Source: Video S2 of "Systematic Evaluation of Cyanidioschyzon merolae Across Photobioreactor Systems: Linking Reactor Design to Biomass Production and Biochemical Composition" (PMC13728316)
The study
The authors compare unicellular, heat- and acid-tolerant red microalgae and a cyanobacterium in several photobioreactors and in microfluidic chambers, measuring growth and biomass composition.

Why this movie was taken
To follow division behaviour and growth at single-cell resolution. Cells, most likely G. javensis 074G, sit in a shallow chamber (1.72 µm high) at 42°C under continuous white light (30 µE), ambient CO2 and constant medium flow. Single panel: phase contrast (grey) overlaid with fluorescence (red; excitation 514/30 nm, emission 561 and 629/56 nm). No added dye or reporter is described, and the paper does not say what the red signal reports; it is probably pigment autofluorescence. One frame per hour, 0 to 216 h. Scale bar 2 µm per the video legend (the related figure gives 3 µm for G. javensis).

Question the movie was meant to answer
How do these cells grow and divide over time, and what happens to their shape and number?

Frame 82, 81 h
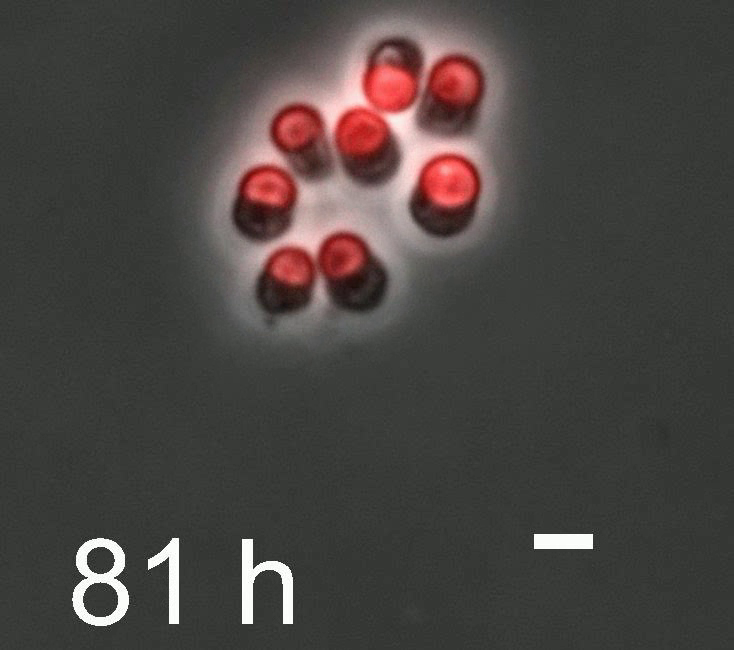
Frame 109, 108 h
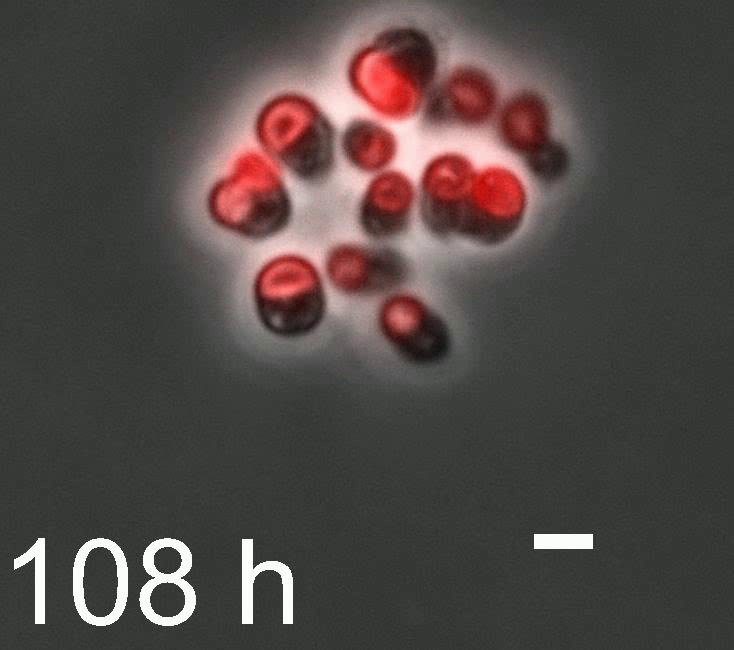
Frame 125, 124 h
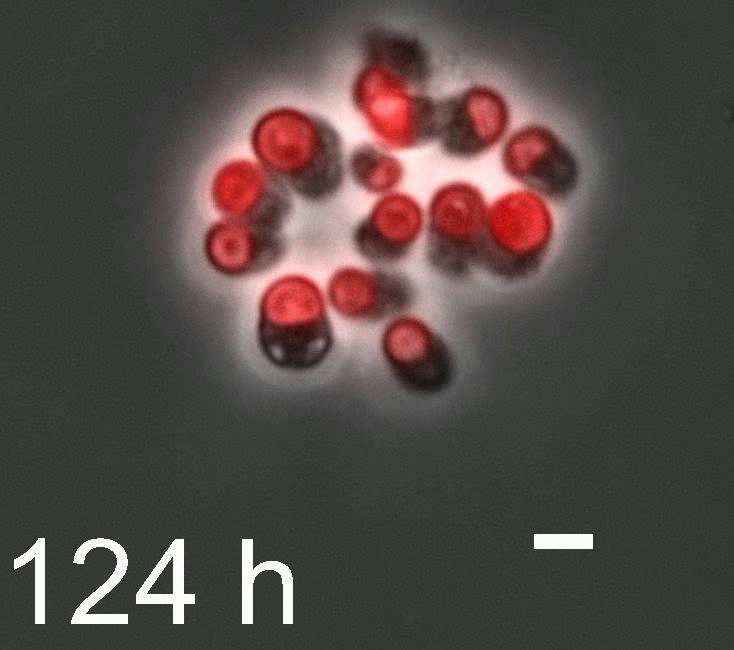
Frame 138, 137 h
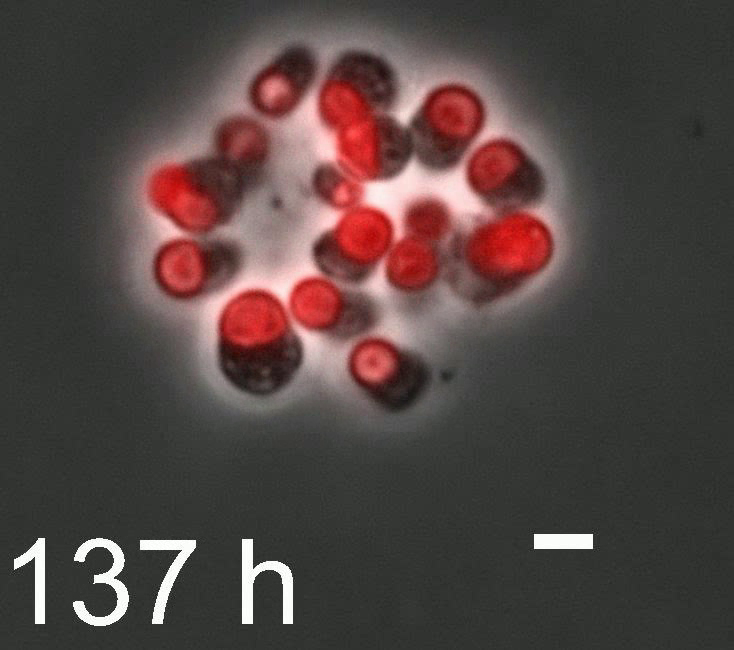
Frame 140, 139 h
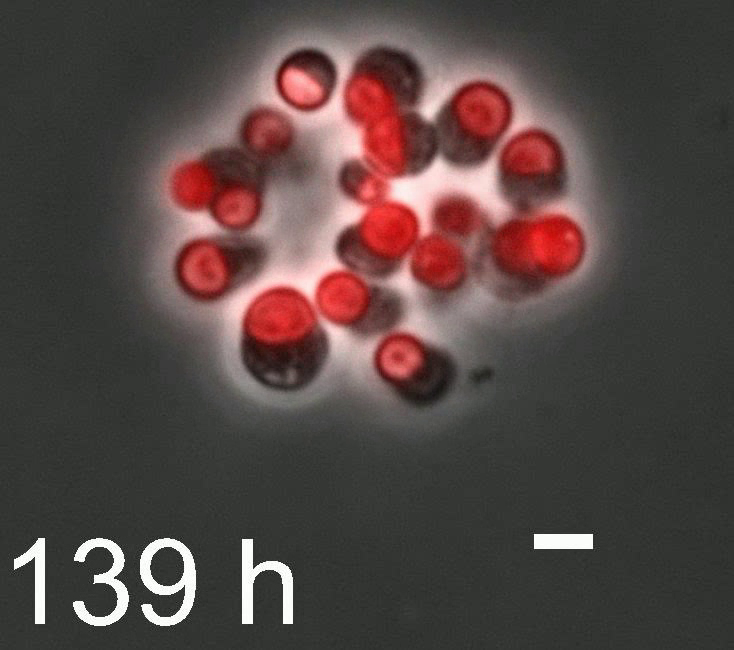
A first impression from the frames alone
One sister keeps enlarging around a single plastid for about 150 h, then starts to pinch it. Seen: the pair separates at about 61-62 h. The lower-right sister has two plastids by 98 h, but the lower-left cell keeps one until 213 h while growing to about 4 µm across by the legend's scale. It then notches and constricts that plastid by 216 h. Known: plastid division normally precedes cytokinesis in C. merolae. Inference: a reversible block before plastid division (missed cell-cycle commitment, endoreplication or a ploidy change) fits better than failed cytokinesis, because the delay lies upstream and ends spontaneously. Neither size nor age alone triggers division here.

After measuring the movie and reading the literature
One alga grew 150 hours before starting division
In a small clone of the red alga Cyanidioschyzon merolae, seven of eight third-round cells split their single plastid within about 65 hours of birth, but the eighth kept growing for about 151 hours before it began to pinch its plastid, just as the movie ended.

What cannot be tested comes first: there is no DNA or cell-cycle marker, one colony, one giant, and the movie ends before the giant divides.

The cell itself is real and was described accurately. The species is Cyanidioschyzon merolae, as captioned: cells split in two and carry one plastid each, whereas the paper's other movie shows Galdieria releasing many daughters.

The pair separates at 61-62 h. One sister stretches its plastid at about 95-97 h and finishes dividing near 102 h. The other grows from 3.6 µm2 at 85 h to 13.3 µm2 at 216 h, reaching 4.1 µm across by the legend's bar. Its plastid keeps pace, at 41-46% of cell area to 203 h. Hour-by-hour views show one plastid until 212 h, and its outline is smooth in 126 of 128 frames. Two frames, 194-195, dip to 0.93 and 0.91 and recover, without a second lobe. From 213 h solidity falls steadily to 0.89 and two lobes appear. A second enlarged cell followed the same course and then divided, so the notch is very probably plastid division.

How unusual is it? Among all eight third-round cells, seven notch their plastid about 16 to 65 h after birth; the giant takes 151 h. So the giant is 1 of 8, at the end of a wide spread. It is not wholly alone later: its niece shows no notch for at least 114 h, and the upper-centre cell waited about 80 h. Later cells were not all counted, so no frequency is claimed.

Failed cytokinesis is unlikely, because the plastid had not divided. A delay upstream of plastid division in a growing cell fits best. Size is not a sufficient trigger: two relatives were 2.7 and 3.0 µm shortly before plastid division, and the giant waited 82 h beyond 3.0 µm. That the delay is G1, or involves extra DNA, is inference. Crowding, flattening, low CO2 or light exposure may contribute, but would not alone make adjacent sisters differ.

The source text reports fission and mean growth rates, not this spread; its figure images could not be opened. The nearest paper opened followed single C. merolae cells, found generation times of 8-24 h governed by stage I, positively correlated sisters, and newly seeded cells that paused about 40 h and enlarged. What remains new is one longer, sister-discordant case in a cell born inside the device. Sister correlations in the authors' three sequences would show whether it matters.

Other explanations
1. Endoreplication or ploidy change. For: area about 3.7 times that at frame 86. Against: no direct evidence, and a near-constant plastid fraction with slowing growth does not require it. About 15%; untestable here without a DNA marker.

2. Chamber stress: crowding, flattening, repeated excitation, 30 µE and ambient CO2. For: several cells are slow, growth slows late, some cells lose red signal, the third-round cells range from 16 to 151 h. Against: adjacent sisters took 35 and 151 h, so stress alone does not choose the cell. A contributor at about 50%, not exclusive.

3. Failed cytokinesis or a binucleate giant. For: large size; the outline is briefly dumbbell-shaped at frame 80. Against: at frame 80 there is one plastid, and no divided plastid before 213 h in hourly views. Below 5%.

4. A second plastid hidden underneath, or an unseen earlier division. For: widefield overlay; solidity dips at frames 194-195. Against: no second lobe hourly, including as the cell rotates; the two final lobes arise from the single outline. About 5%.

5. Fusion or lineage swap at a frame jump. Against: registered tracking passes every jump and the cell stays peripheral with gradual growth. Below 3%.

6. The last notch is a bend, not division. For: earlier transient deformation at 209, and 194-195 dips to 0.91 that recovered. Against: four-frame monotonic fall, two visible lobes, same course as the control cell that divided. About 12%.

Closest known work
Nearest: PMC8052221 (opened; Ichinose and Iwane 2021, long-term imaging of single C. merolae). Same: generation times fluctuate (8-24 h), the spread follows stage I length, and newly seeded cells stop for about 40 h, enlarge, then divide. Left as new: a cell born inside the device, delayed about 151 h to plastid notch against 35 h for its sister, where that paper found sisters positively correlated. 

PMC4206486 (passages opened): dominant-negative DRP5B blocks final chloroplast scission, leaving connected plastids. Here the plastid is unconstricted during the delay.

PMC6606799 (passages opened): RBR-E2F control of G1/S in C. merolae. A plausible pathway; no delayed single cells in the passages read.

PMC7169423 (passages opened): ESCRT in abscission; no equivalent cell in the passages read.

PMC8301940 (abstract only): Galdieria sulphuraria multiple fission; a different division mode.

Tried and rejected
- Fixed-threshold plastid tracking merged neighbours; not used.
- Hourly solidity with interpolated centres gave 21 of 128 low frames before the notch (minimum 0.85), with the window off-centre at stage shifts or including neighbours; replaced by frame-to-frame registration, leaving 2 of 128 low frames (194-195).
- The sister's outline at frame 94 leaked into background (6.96 µm2) and is not used.
- A check plastid areas dip at frames 206-209 with cell rotation and an imperfect window; not used as areas.
- Splices or repeats: no near-zero frame difference; saturation below 1% of pixels. Red intensity is not used as evidence, display scaling being unknown.
- The Galdieria identity was rejected.
- Searches for polyploidy, chloroplast-division checkpoint and giant cells gave no matching C. merolae report; the search covers titles and abstracts of open papers only.
- Figure images could not be opened.

